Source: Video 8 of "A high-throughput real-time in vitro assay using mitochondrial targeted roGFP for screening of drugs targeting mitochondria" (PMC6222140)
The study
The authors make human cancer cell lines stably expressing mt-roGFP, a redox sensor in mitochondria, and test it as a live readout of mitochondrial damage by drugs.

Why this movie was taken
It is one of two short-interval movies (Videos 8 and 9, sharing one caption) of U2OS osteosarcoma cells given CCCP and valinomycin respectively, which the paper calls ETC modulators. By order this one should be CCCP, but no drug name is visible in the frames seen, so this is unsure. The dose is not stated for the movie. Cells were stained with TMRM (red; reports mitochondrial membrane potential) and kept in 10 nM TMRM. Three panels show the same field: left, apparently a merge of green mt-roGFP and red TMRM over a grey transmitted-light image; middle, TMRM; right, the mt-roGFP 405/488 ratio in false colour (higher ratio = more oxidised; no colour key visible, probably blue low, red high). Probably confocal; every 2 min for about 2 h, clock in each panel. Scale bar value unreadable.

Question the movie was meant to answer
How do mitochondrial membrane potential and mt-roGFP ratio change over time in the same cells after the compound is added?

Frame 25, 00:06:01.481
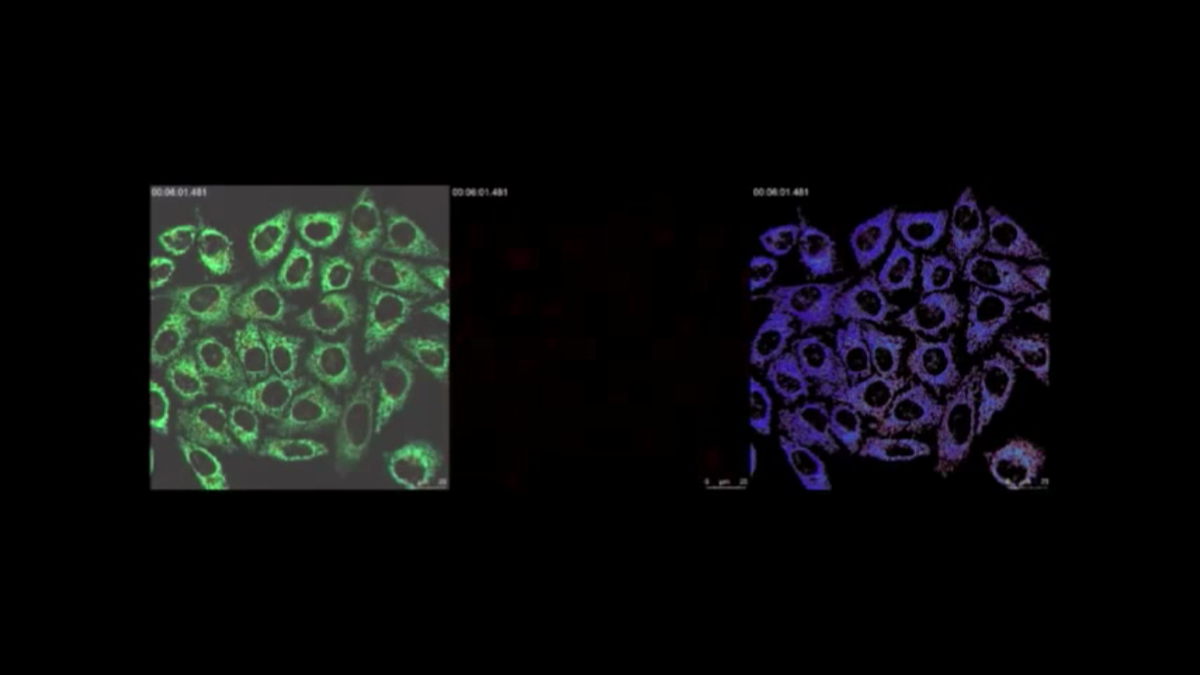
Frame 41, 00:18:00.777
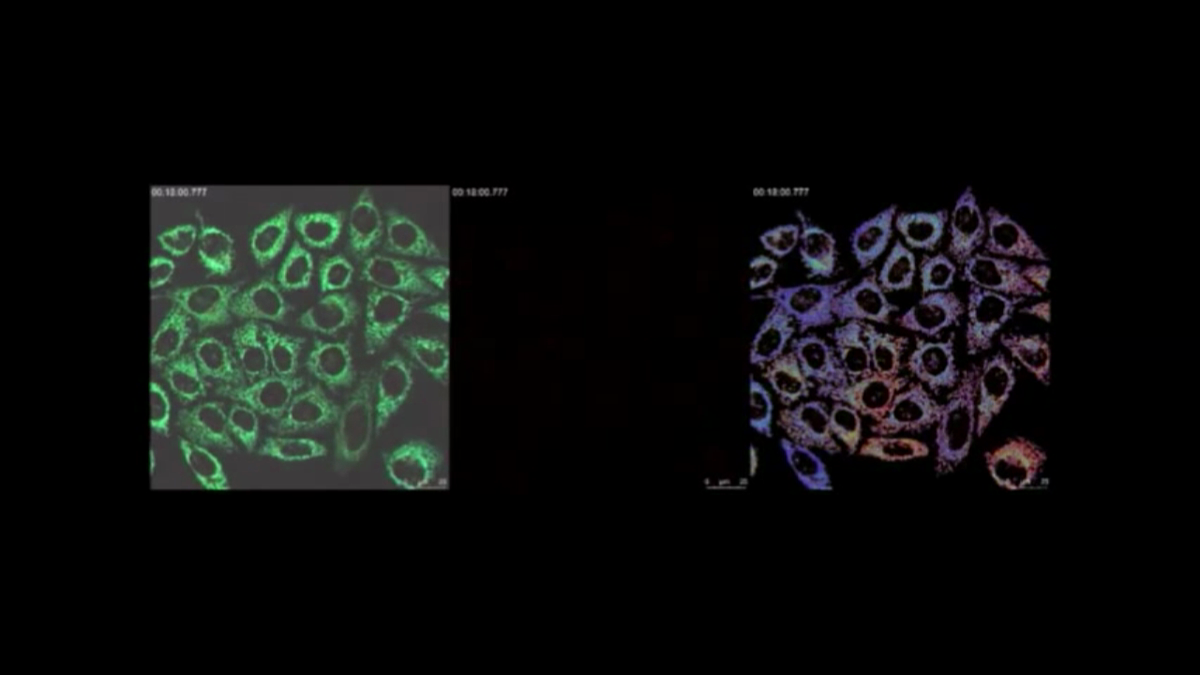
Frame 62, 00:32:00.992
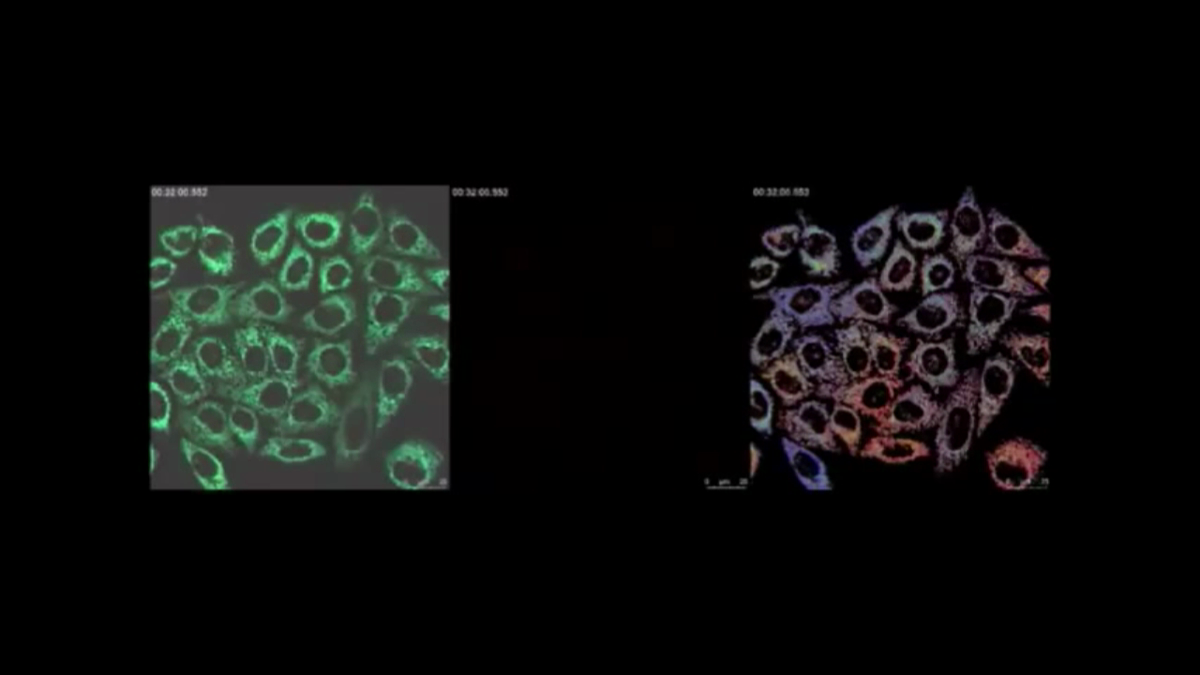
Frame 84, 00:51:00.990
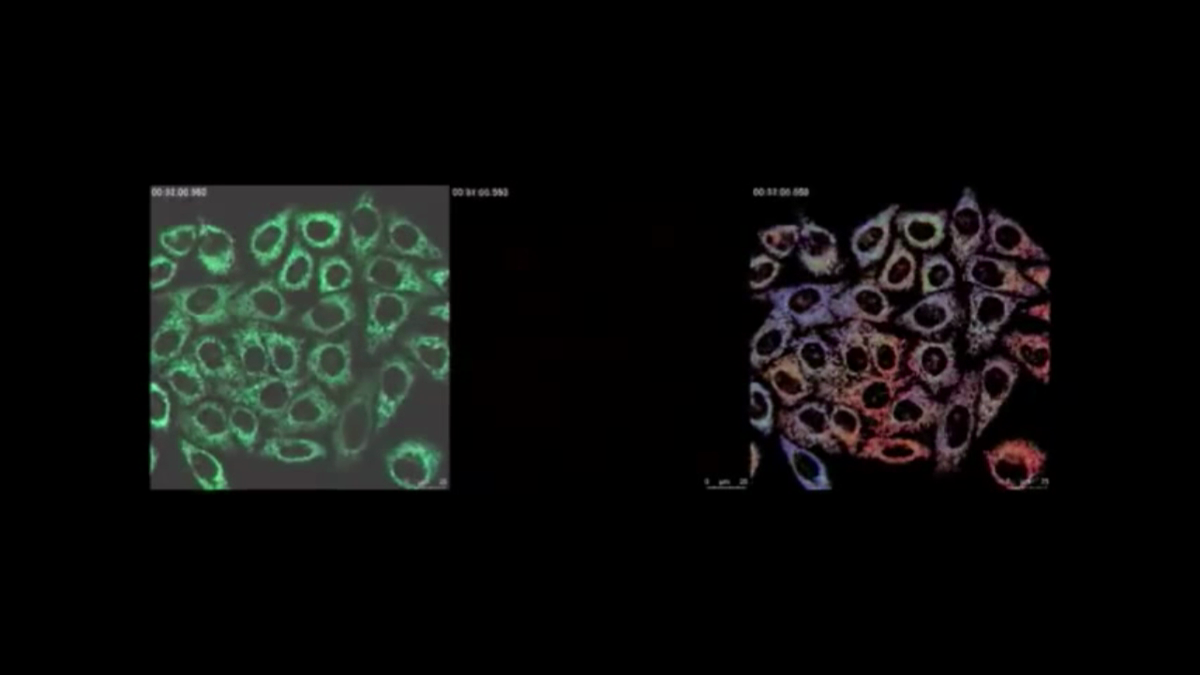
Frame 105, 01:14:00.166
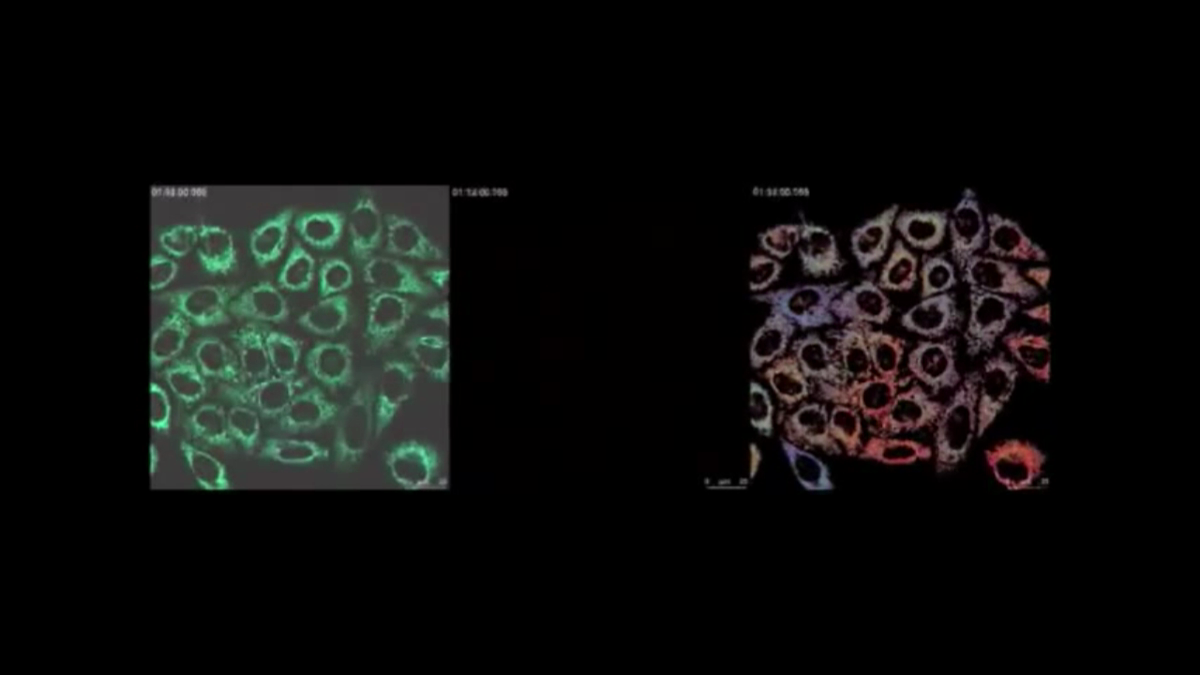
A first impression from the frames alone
Very different oxidation in close neighbours on the low-ratio flank, which a smooth optical gradient does not explain. Seen: the partly visible border cell looks low at first, then reaches a clearly higher ratio from about clock 18 min to the end, while the spindle-shaped cell close beside it stays among the least oxidised. The broad left cell also keeps a sharp ratio boundary with neighbours that become more oxidised. Inference: this weakens the field-shading explanation in the notes and the claim that cells shift nearly in parallel; some cells seem truly resistant or sensitive. NNT or IDH2 level, glutathione pool, NADPH supply or drug handling could differ. The border cell is cropped, so edge effects need exclusion.

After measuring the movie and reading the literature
Some neighbouring cells oxidise their mitochondria at different speeds
After a drug abolishes the mitochondrial voltage across one field of cultured cancer cells, 10 of 34 neighbouring pairs that started alike show a clearly different rise in a mitochondrial oxidation signal by 24 minutes, which a smooth brightness gradient does not explain.

Tests first. The redox claim needs probe calibration, a pH control and an untreated movie; none exists, so cause and mechanism are untested. The merge-panel test came out against the border cell. What can be tested is whether the displayed ratio rises differently in neighbours, and whether shading explains it.

Within minutes the drug (CCCP by order, inferred) removes the TMRM signal across the field. The named pair then splits: border sliver and spindle start alike (0.36 v 0.33), differ by 18 min (0.51 v 0.38) and are close again at the end (0.54 v 0.50). Pixels of other cells in the same edge strip rise less, but the sliver has only 142-247 pixels and its merge-panel colour is high from the start and flat between 6 and 24 min. It should not carry the claim. The broad cell is among the least oxidised, yet its contacts with L1 and bR step by only about 0.01-0.02; 'sharp' is not supported there.

The claim kept is a count. Of 34 neighbouring pairs that started alike, 10 split at 24 min, 9 of them with the same sign in the merge panel; 24 do not split. At 12 min it is 6, at the end 6. Pairs share cells, so they are not independent. L3 and LB are the clearest: both 0.32 at first, 0.56 v 0.42 at 24 min, with merge change +0.15 v +0.07, although merge levels do not separate them.

Baseline is mostly a smooth plane (R2 0.81), which looks optical (inference). The rise over 32 cells is not: position explains 4% at 12 and 24 min, baseline does not predict it, and quadrants of a cell agree (ICC about 0.65). Panels agree moderately on the change at 12-24 min (rho about 0.45) and not significantly later. Position plus brightness explain 15% at 24 min but 46% at the end, so late differences may largely reflect thickness, focus, background or bleaching. Neighbours are also somewhat more alike than chance late. In Video 9 the spread repeats, but position explains 28%.

So smooth shading fails as the main reason for early differences in this field, as the first reader argued. 'Resistant' is too strong, and NNT, IDH2, glutathione and drug handling remain guesses.

The paper describes the order of potential loss and ratio change and pictures mixed cells after CCCP in Fig. 2B; the images of Supp. Figs 7 and 8 could not be opened. Redox heterogeneity among identical cells is known in yeast. This is a modest new case of a known kind.

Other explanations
1. Field shading. For: baseline plane R2 0.81; left-right component in Video 9's rise. Against: rise has plane R2 0.04-0.12 in Video 8. About 10% as main cause of the spread in rise; likely main cause at baseline.
2. Brightness, thickness, focus or bleaching bias (background offset). For: residual rise v green brightness rho 0.34 at 24 min, 0.53 at the end; position plus brightness R2 0.46 at the end. Against: R2 0.10 at 12 min and 0.15 at 24 min. About 25% as main early cause; about 45% for the late spread.
3. Cropping or chroma blending at the border. For: few pixels, merge panel disagrees. Against: same strip in other cells rises less. About 30% for the sliver; LB is also border-cut, but pairs of uncut cells split too (L3/L2, C4/C5, flat/C5).
4. Matrix pH or other probe photophysics: untestable without a pH control or calibration.
5. Local drug concentration or environment: neighbours are more alike than chance at the end (P 0.002) and borderline earlier (0.046, 0.15, 0.04). This goes partly against cell-autonomous variation; residual shading could also cause it.
6. Baseline TMRM: weak (rho 0.14-0.23).

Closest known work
Nearest opened: PMC6222140 (source): same cells and drugs, pictured mixed ratios after CCCP at 24 h, single-cell scatter for other drugs. Left as new: only the early, neighbour-by-neighbour spread in rise under acute depolarisation.
PMC6023615 (opened, passages): Grx1-roGFP2 shows oxidised and reduced subpopulations of genetically identical yeast; same principle; differs in organism, flow cytometry, ageing instead of uncoupling.
PMC6616877 (opened, passages): thiols including glutathione reverse FCCP uncoupling in mitochondria and reduce FCCP/CCCP membrane currents; no single-cell redox data.
PMC6682412 (abstract only): diatom chloroplast roGFP, cell-to-cell variability in live imaging.
PMC7835933 (abstract only): NNT uses membrane potential; background only.

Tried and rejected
Merge-panel blue/green as support for the sliver: unstable at the panel edge; with a brightness cut, high from the start and flat early. Level-to-level panel correlation (rho 0.72 at 12 min) can be carried by shared shading, so it was replaced by correlation of change, which is weaker. Quadratic position fits: worse leave-one-out. TL3 and M1 lost or merged in segmentation. Late clock times illegible. No DTT/peroxide calibration, flat field, pH control, untreated movie or enzyme staining can be run from the files. Searches found no neighbour-resolved uncoupler study, but match titles and abstracts only.

